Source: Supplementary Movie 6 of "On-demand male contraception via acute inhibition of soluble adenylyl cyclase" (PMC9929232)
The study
The authors give male mice small-molecule inhibitors of soluble adenylyl cyclase (sAC), the bicarbonate-regulated enzyme that makes cAMP in sperm, and test sperm function, mating and fertility.

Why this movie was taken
It is part of a time course after one intraperitoneal injection of the sAC inhibitor TDI-11861 (50 mg/kg) into wild-type C57BL/6J males. Sperm were taken from the cauda epididymis, diluted in inhibitor-free non-capacitating medium and filmed at 37 °C on a 100 µm deep slide for computer-assisted sperm analysis. Sperm appear bright on black; no fluorescent marker is described. Six panels: top row 0.25, 1 and 4.5 h; bottom row 9 h, 24 h, and 1 h plus db-cAMP/IBMX (cell-permeable cAMP analogue plus a phosphodiesterase inhibitor). Hours are time from injection to sperm isolation, not movie time; each panel is a separate sample. The vehicle control is in another movie. Acquisition is listed as 60 Hz, 30 frames per field; playback speed and scale are not given.

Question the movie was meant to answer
How do epididymal sperm move at different times after the male was injected, and does adding db-cAMP/IBMX make any difference at 1 h?

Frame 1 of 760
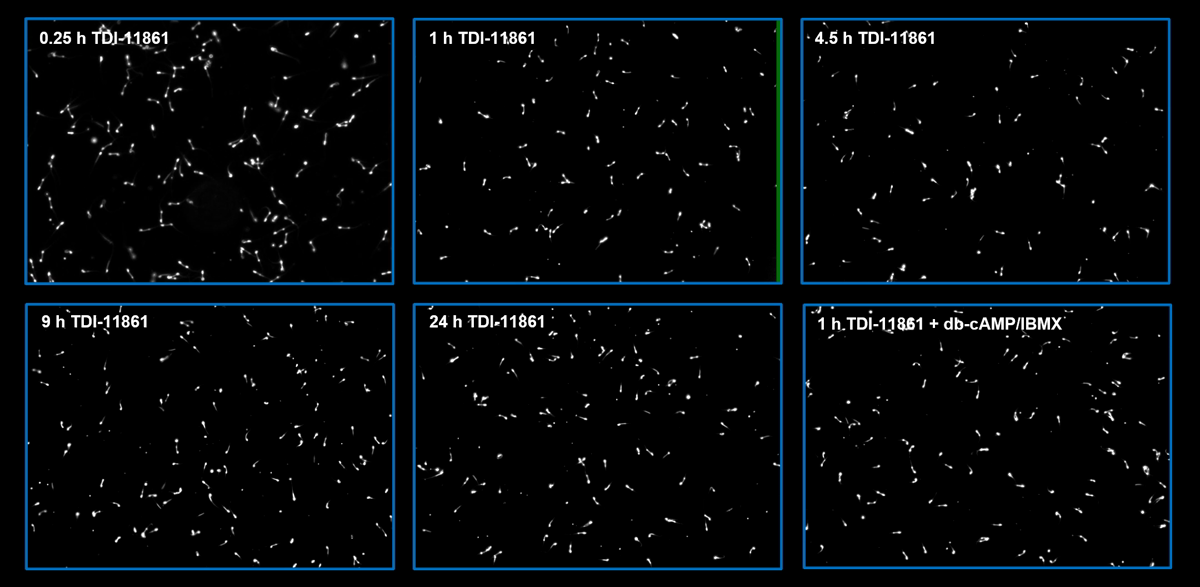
These are mouse sperm from the cauda epididymis, each a head carrying the DNA, a mitochondria-rich midpiece and a long flagellum whose dynein motors burn ATP to bend the tail. In the cauda, low bicarbonate helps keep sperm quiescent. When bicarbonate and calcium rise, normally at ejaculation, sAC makes cAMP, which activates PKA and speeds the beat; longer stimulation supports capacitation.

The experiment asks whether an inhibitor given to the male stays on sAC after the sperm are diluted into drug-free medium, and when activity returns as the drug clears and dissociates. The db-cAMP/IBMX sample supplies cAMP downstream of sAC and slows its breakdown, so movement there would show that the flagellar machinery is intact and only the signal was missing.

For now, every sample contains well-dispersed sperm, mostly single, with a few touching or clumped. Heads and the proximal flagellum scatter most light, giving short rods or dumbbells, while most of the thin distal tail is lost. Some cells are straight and others bent, but a bend in one frame could be a beat or a resting curve, so motility cannot yet be judged. The 0.25 h field is more crowded, which probably reflects sample dilution rather than the drug.

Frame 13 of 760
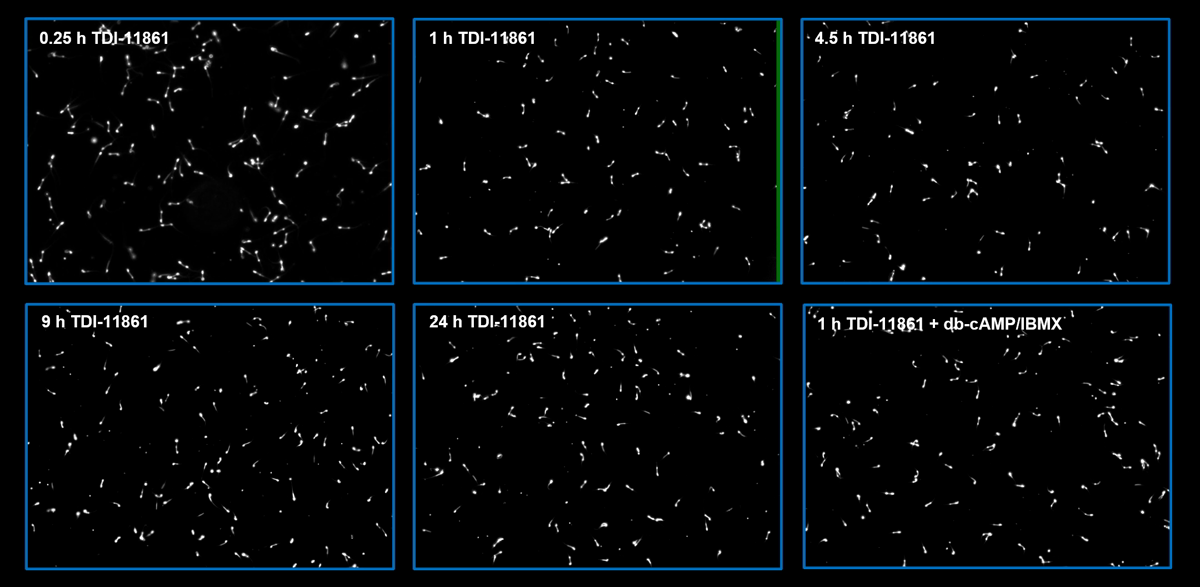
The sperm now separate by time since injection. At 1 h, nearly every cell keeps its position and tail curve, so those earlier bends were mostly resting shapes; only a few cells turn or creep, and one arm of a branched group flexes. At 24 h, many sperm bend and progress in different directions past stationary neighbours, which is active swimming rather than fluid drift. At 4.5 h a minority move, including cells separating from a central cluster, while many stay put; at 9 h movement is more widespread. The 0.25 h picture does not change at all, even in its faintest specks, so it is probably a held still and cannot yet show whether those sperm move.

The db-cAMP/IBMX sample also has many cells moving and changing curvature. Because its 1 h counterpart is nearly still, dynein, the axoneme and the ATP supply must remain usable in many of these sperm, which argues against general toxicity and places the block upstream, at cAMP supply.

Stillness in inhibitor-free medium fits drug that stays bound to sAC after dilution. On purified sAC, TDI-11861 has a residence time of about 390 s at 37 °C and about 1,070 s at 30 °C in two different assays (PMC9554468). The later movement probably reflects falling occupancy as the male clears the drug, though neither is measured here.

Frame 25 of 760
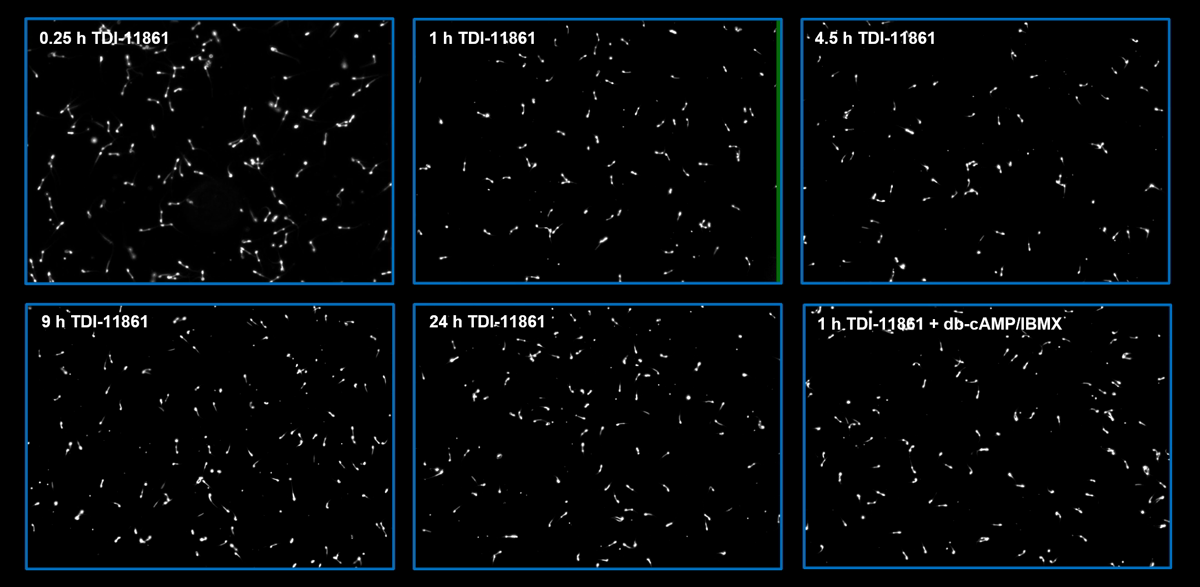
The inhibitor's block and its bypass hold through this interval. Most sperm taken at 1 h keep the same positions and tail curves, but the block is not complete: one arm of a branched group arches and flattens, and a few single cells slowly turn or creep, so weak dynein activity persists without useful progress. The 0.25 h picture is still unchanging and says nothing about motion. With db-cAMP/IBMX, many sperm repeatedly change head angle and midpiece curvature, some swinging widely with little net advance. This is what flagellar beating driven by restored cAMP, probably through PKA acting on axonemal proteins, would look like. The large final rearrangement in this sample is a clip restart, since the cells return to their opening arrangement and immobile spots keep their places, so it should not be read as a burst of speed.

At 4.5 h, one sperm swings beside an immobile neighbour but barely travels, so beating and progression are separable; it may be tethered. Sperm at 24 h again redistribute widely. At 9 h many cells stay put while others travel, a partial, mixed recovery that still looks broader than at 4.5 h. It may reflect different residual sAC inhibition between cells, or sperm that were immotile anyway.

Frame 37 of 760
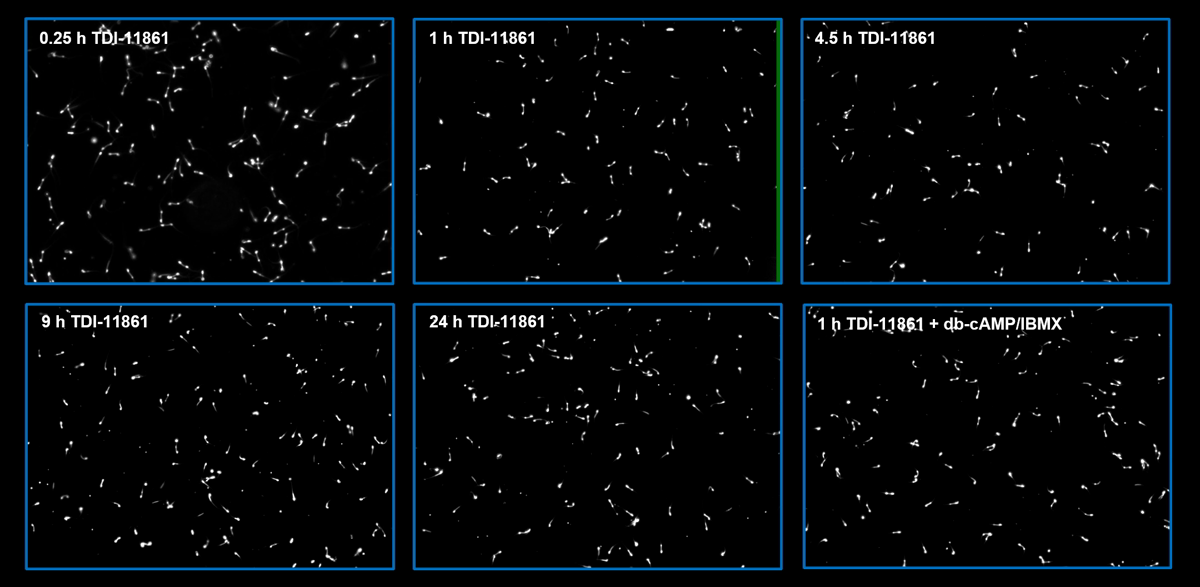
Sperm taken at 24 h now sustain progression as well as bending. One holds a nearly straight course out of the field and another advances steadily while its tail curve changes, as round, inert spots stay fixed. At a sperm's scale, viscosity stops a cell almost at once if its tail stops, so this continuous travel means dynein is doing work throughout. The medium is non-capacitating, so this probably reflects cAMP that sAC supplies for basal motility rather than capacitation, consistent with sAC-null mouse sperm, which barely twitch and do not progress (PMC11855772).

With db-cAMP/IBMX, many sperm swing their heads and change position gradually, while most sperm at 1 h remain in place; one 1 h tail in the branched group still flexes weakly and a few cells turn. The 0.25 h picture stays unchanged. These small steps, with no restart here, make the bypass more convincing than the earlier jump did. Progression within the db-cAMP/IBMX sample is uneven, perhaps because some tails are stuck or respond weakly. At 4.5 and 9 h, shifting and stationary cells still coexist, consistent with partial recovery.

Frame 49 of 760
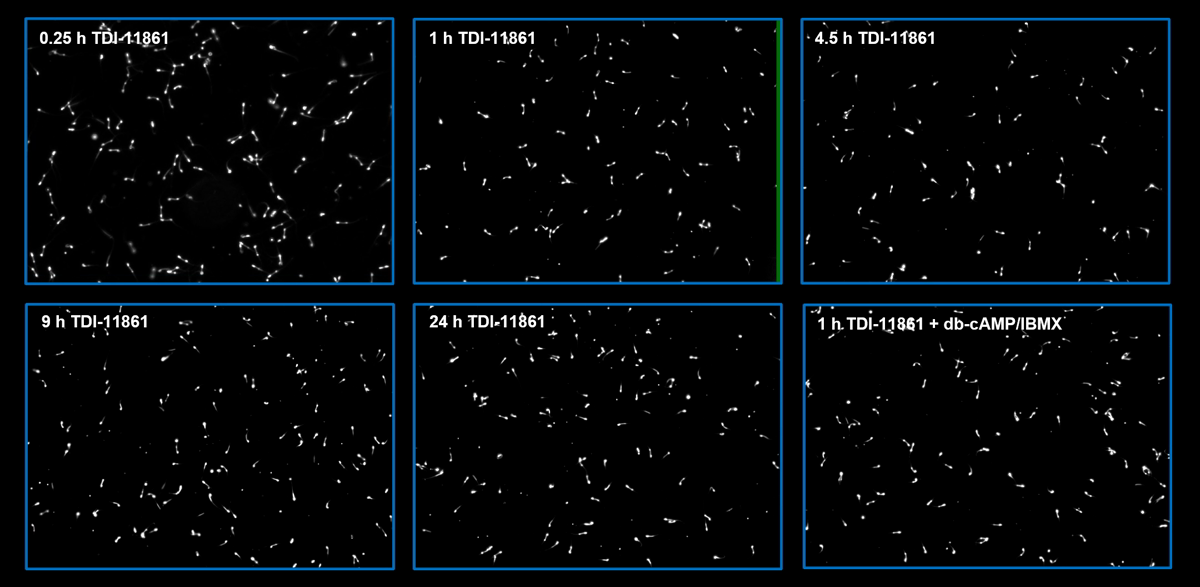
Flagella in the 24 h sperm keep bending and redirecting their cells. One sperm swings its head back and forth with little net travel, while two that overlap near the edge of the field draw apart. Dynein is therefore working in both, but the beat becomes progress in only some cells, perhaps because others are tethered or beat too symmetrically about a point.

The sudden final redistribution in the 1, 4.5, 9 and 24 h and db-cAMP/IBMX samples is a clip restart: the cells return together to where they were near frame 3, inert spots stay fixed and earlier motion was gradual. If each pass is the listed 30 frames at 60 Hz, it holds roughly half a second of real swimming, so my "sustain progression" at 24 h applies only to that window and repeats add no independent evidence.

At 1 h most sperm remain fixed, with a few slow exceptions and the branched group's flexing arm. Half a second should span at least a beat or more of ordinary mouse sperm motility, so the block there looks real but not total. The 0.25 h picture stays unchanged, then the whole field steps sideways together at frame 49, which is a display shift; its sperm cannot yet be called immotile.

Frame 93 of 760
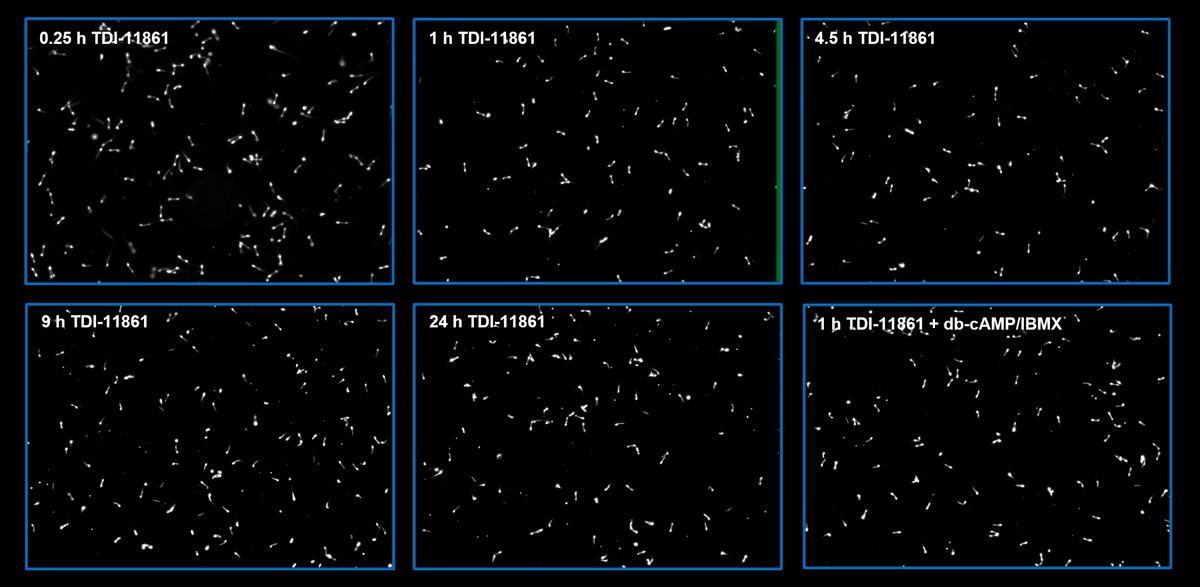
The 0.25 h sperm are seen moving for the first time. From frame 49 to about 71 their picture runs, then it resets at frame 73 and holds still. Most cells keep their places, but a sizeable minority twitch: they swing about a fixed point, cross and uncross attached neighbours, or rock within small groups, and very few travel. Dynein is therefore not shut off completely; what is missing is a beat strong enough to progress. Sperm lacking sAC also barely twitch in place (PMC11855772), so this probably reflects basal, low-cAMP activity or incomplete inhibition.

Many 24 h sperm keep their flagella working and disperse along crossing, gently curving paths while round, inert spots hold still, so drift cannot carry them. This is the same pass seen from frame 3 to 47, so it adds no evidence of endurance. Across the pass, 42 of 90 cell traces at 24 h travel, against 31 of 95 at 9 h, only 3 of 55 at 4.5 h and 2 of 63 at 1 h. The 1 h movers turn or creep, and one branched tail flexes in place, while the rest of the field is fixed.

With db-cAMP/IBMX, 31 of 80 traces travel, many with wide side-to-side swings along short, straight tracks. Supplied cAMP therefore restores movement to many cells, though net progress is less than at 24 h.

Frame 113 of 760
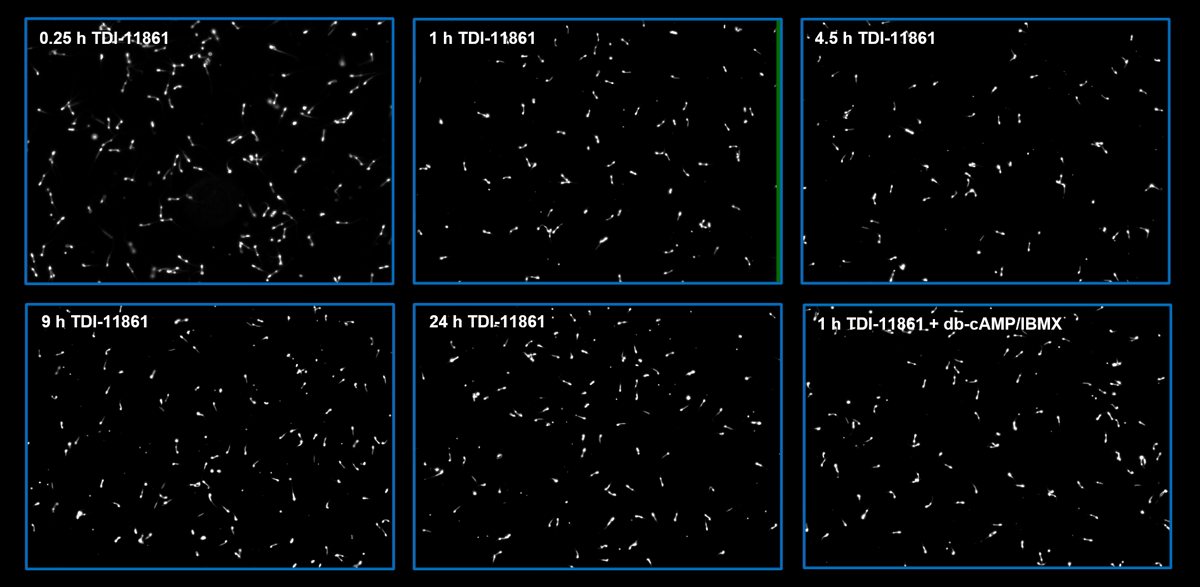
At 24 h, flagellar beating again becomes forward movement in many sperm. Two neighbours below the middle of the field advance gradually on roughly parallel courses, while a round, inert spot nearby stays put. From the small clump left of the middle, one cell stretches outward and pulls clear while its neighbours remain, so contact there is weak enough for a beating tail to break. Dynein is clearly working in these cells, probably under recovered sAC-derived cAMP.

The abrupt rearrangement at frame 95, followed by small continuous steps, comes 46 frames after the one at frame 49 and returns the cells to the same places. It is the same short recording restarting, so it is not a burst of motility or an independent test of endurance.

Most sperm at 1 h keep their positions and curves, including the ring of touching cells, but a few turn in place or creep and one arm of the branched group flexes. The 0.25 h picture is held still again, so it adds nothing beyond the twitching already seen. The db-cAMP/IBMX counterparts shift and reorient in many cells, again placing the block upstream of the motor. The 4.5 and 9 h samples remain mixed, with more travellers at 9 h.

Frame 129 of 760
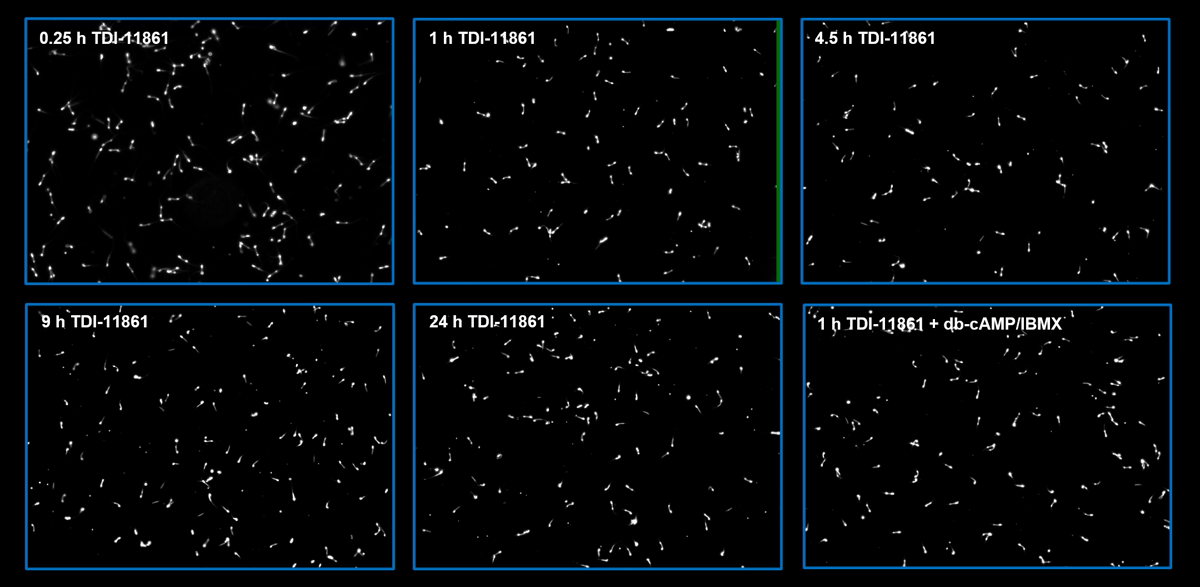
Sperm taken at 24 h keep turning dynein-driven tail bending into travel. Several cells low in the field move in from different directions and meet, overlapping as one bright group by the end, while another advances steadily to the field's edge and the large inert spot stays put. The meeting is probably a chance crossing of swimmers in a 100 µm deep chamber. The same cells met in the same way before frames 37 and 83, because this is the middle of the same 46-frame pass. In those passes the group had loosened into separate arms by the end, which favours passing swimmers over agglutination.

At 1 h most sperm keep their positions and tail curves, including the ring of touching cells. One bead-headed arm of the branched group arches and flattens more than once, and one isolated cell swings from oblique to upright near its starting place. These are signs of weak dynein activity without useful progression. The 0.25 h picture is held still here. With db-cAMP/IBMX, many cells reorient and shift modestly, so supplied cAMP still supports beating. At 4.5 and 9 h, moving and stationary sperm coexist, as before.

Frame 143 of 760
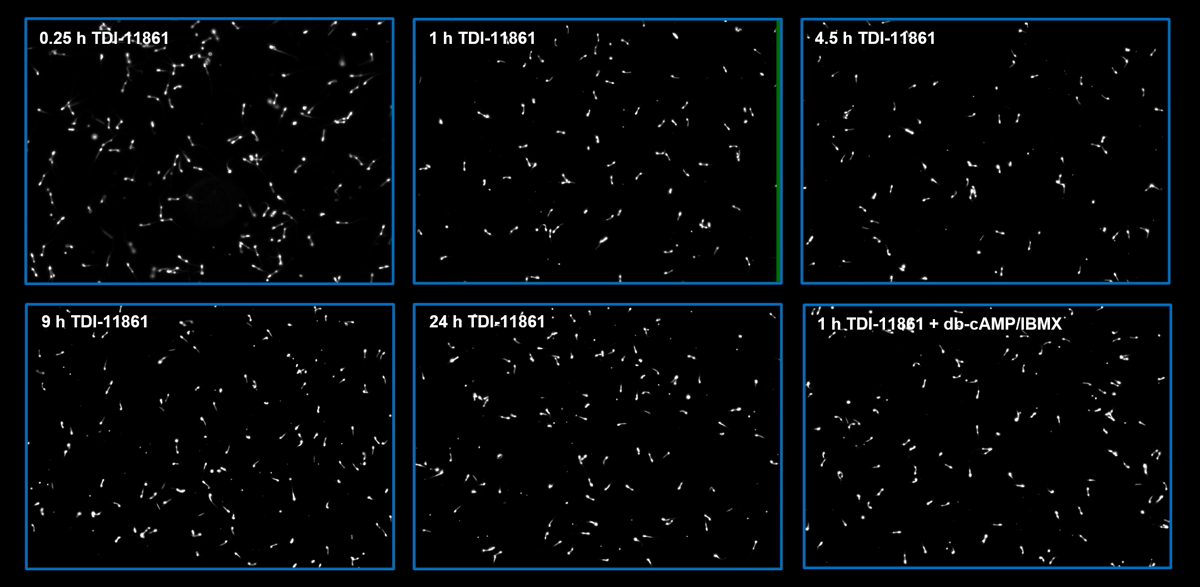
The 24 h sperm that met low in the field are crossing paths rather than sticking together. Their bright overlap lengthens, takes on separate arms, then opens into distinct cells within a few frames, so active tails carry them apart; this favours passing swimmers over agglutination. Other 24 h cells near the middle keep bending and shifting while the inert spots hold still.

An abrupt rearrangement then appears at frame 141 in the 1, 4.5, 9 and 24 h and db-cAMP/IBMX samples. It comes 46 frames after the previous one, and by frame 143 the 24 h cells match their arrangement at frame 97. The jump is therefore a restart, not a burst of motility, and later repeats add no evidence of endurance.

Most sperm at 1 h keep the same positions and tail curves, as expected while sAC remains largely occupied, but the branched group's arm continues to arch and flatten. The 0.25 h picture is held still, so its sperm cannot be judged here. With db-cAMP/IBMX, many cells still reorient, so the motor remains responsive to supplied cAMP.

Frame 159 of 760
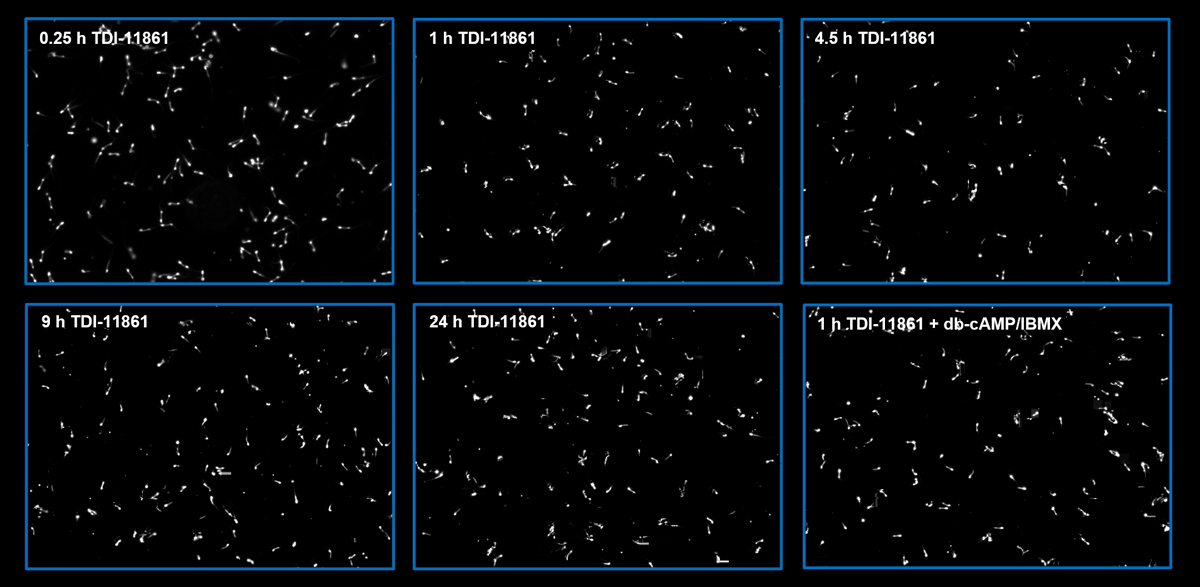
At 24 h, dynein-driven bending moves sperm gradually until frame 151: cells below the middle of the field change spacing and head angle step by step, and one cell stretches away from the clump left of the middle, while the large inert spot and other round spots stay put.

At frame 153 every field then steps slightly as a whole and the moving cells return to their opening arrangement, so the recording has restarted again, this time partway through a pass. From frame 155, moving sperm at 24 h and with db-cAMP/IBMX take on fragmented, comb-like outlines and appear doubled. Such outlines also appear at 9 h and on some 1 h cells, so this is probably video encoding mixing old and new positions, not agglutination or a more vigorous beat, and speed cannot be judged there.

Most sperm at 1 h keep their positions relative to one another, the ring of touching cells included. Their frayed edges should not be read as twitching, because they appear at the same moment as in the other samples. The 0.25 h picture is a held still. Before the disruption, cells with db-cAMP/IBMX still reorient, so the contrast between missing and supplied cAMP holds. At 4.5 and 9 h, recovery still looks mixed.

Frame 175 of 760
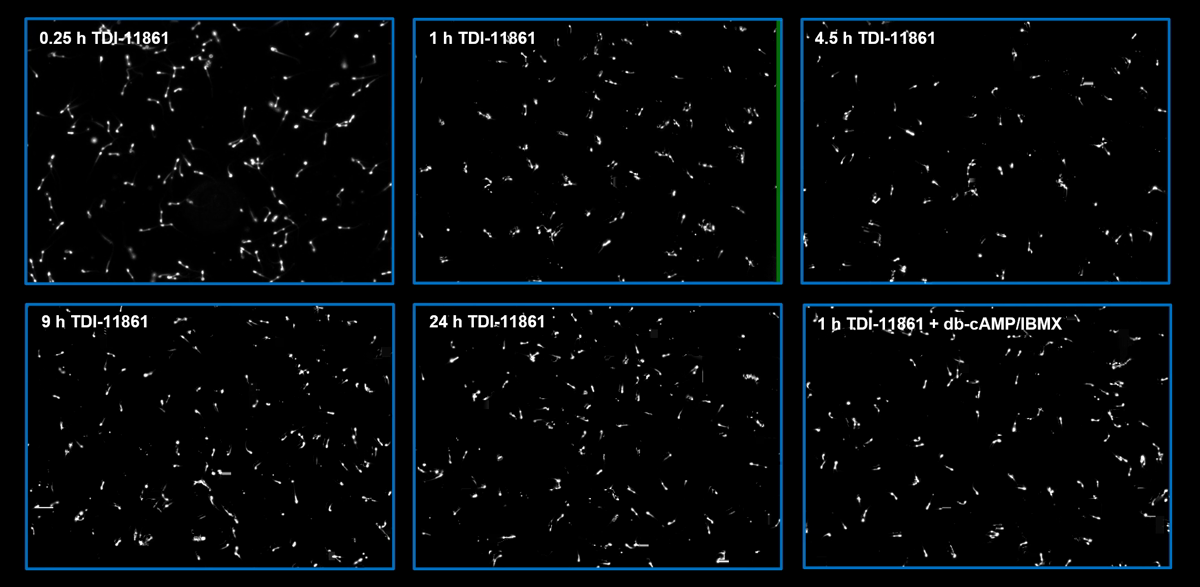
Most sperm taken at 1 h still do no detectable flagellar work. Through this interval their heads and tail curves stay in register, and the ring of touching cells low in the field neither loosens nor turns. A mouse sperm is roughly 120 µm long, too large for thermal motion to shift it noticeably in so short a time, so a cell without cAMP-supported beating simply rests where it settled. Their frayed outlines are video faults rather than twitching, and those faults also hide whether the branched group's arm is flexing. The 0.25 h picture is held still throughout, so it cannot be used as evidence of immotility.

At 24 h, cells in the upper field keep changing spacing and angle in small steps around a round spot that stays put, so their dynein is still active. With db-cAMP/IBMX, many cells also reorient, mostly over short distances, so the bypass still holds. Some sperm shift at 4.5 and 9 h while others stay, but fixed fragments left in the image, clearest at 9 h, make it unsafe to compare speeds or count motile cells here.

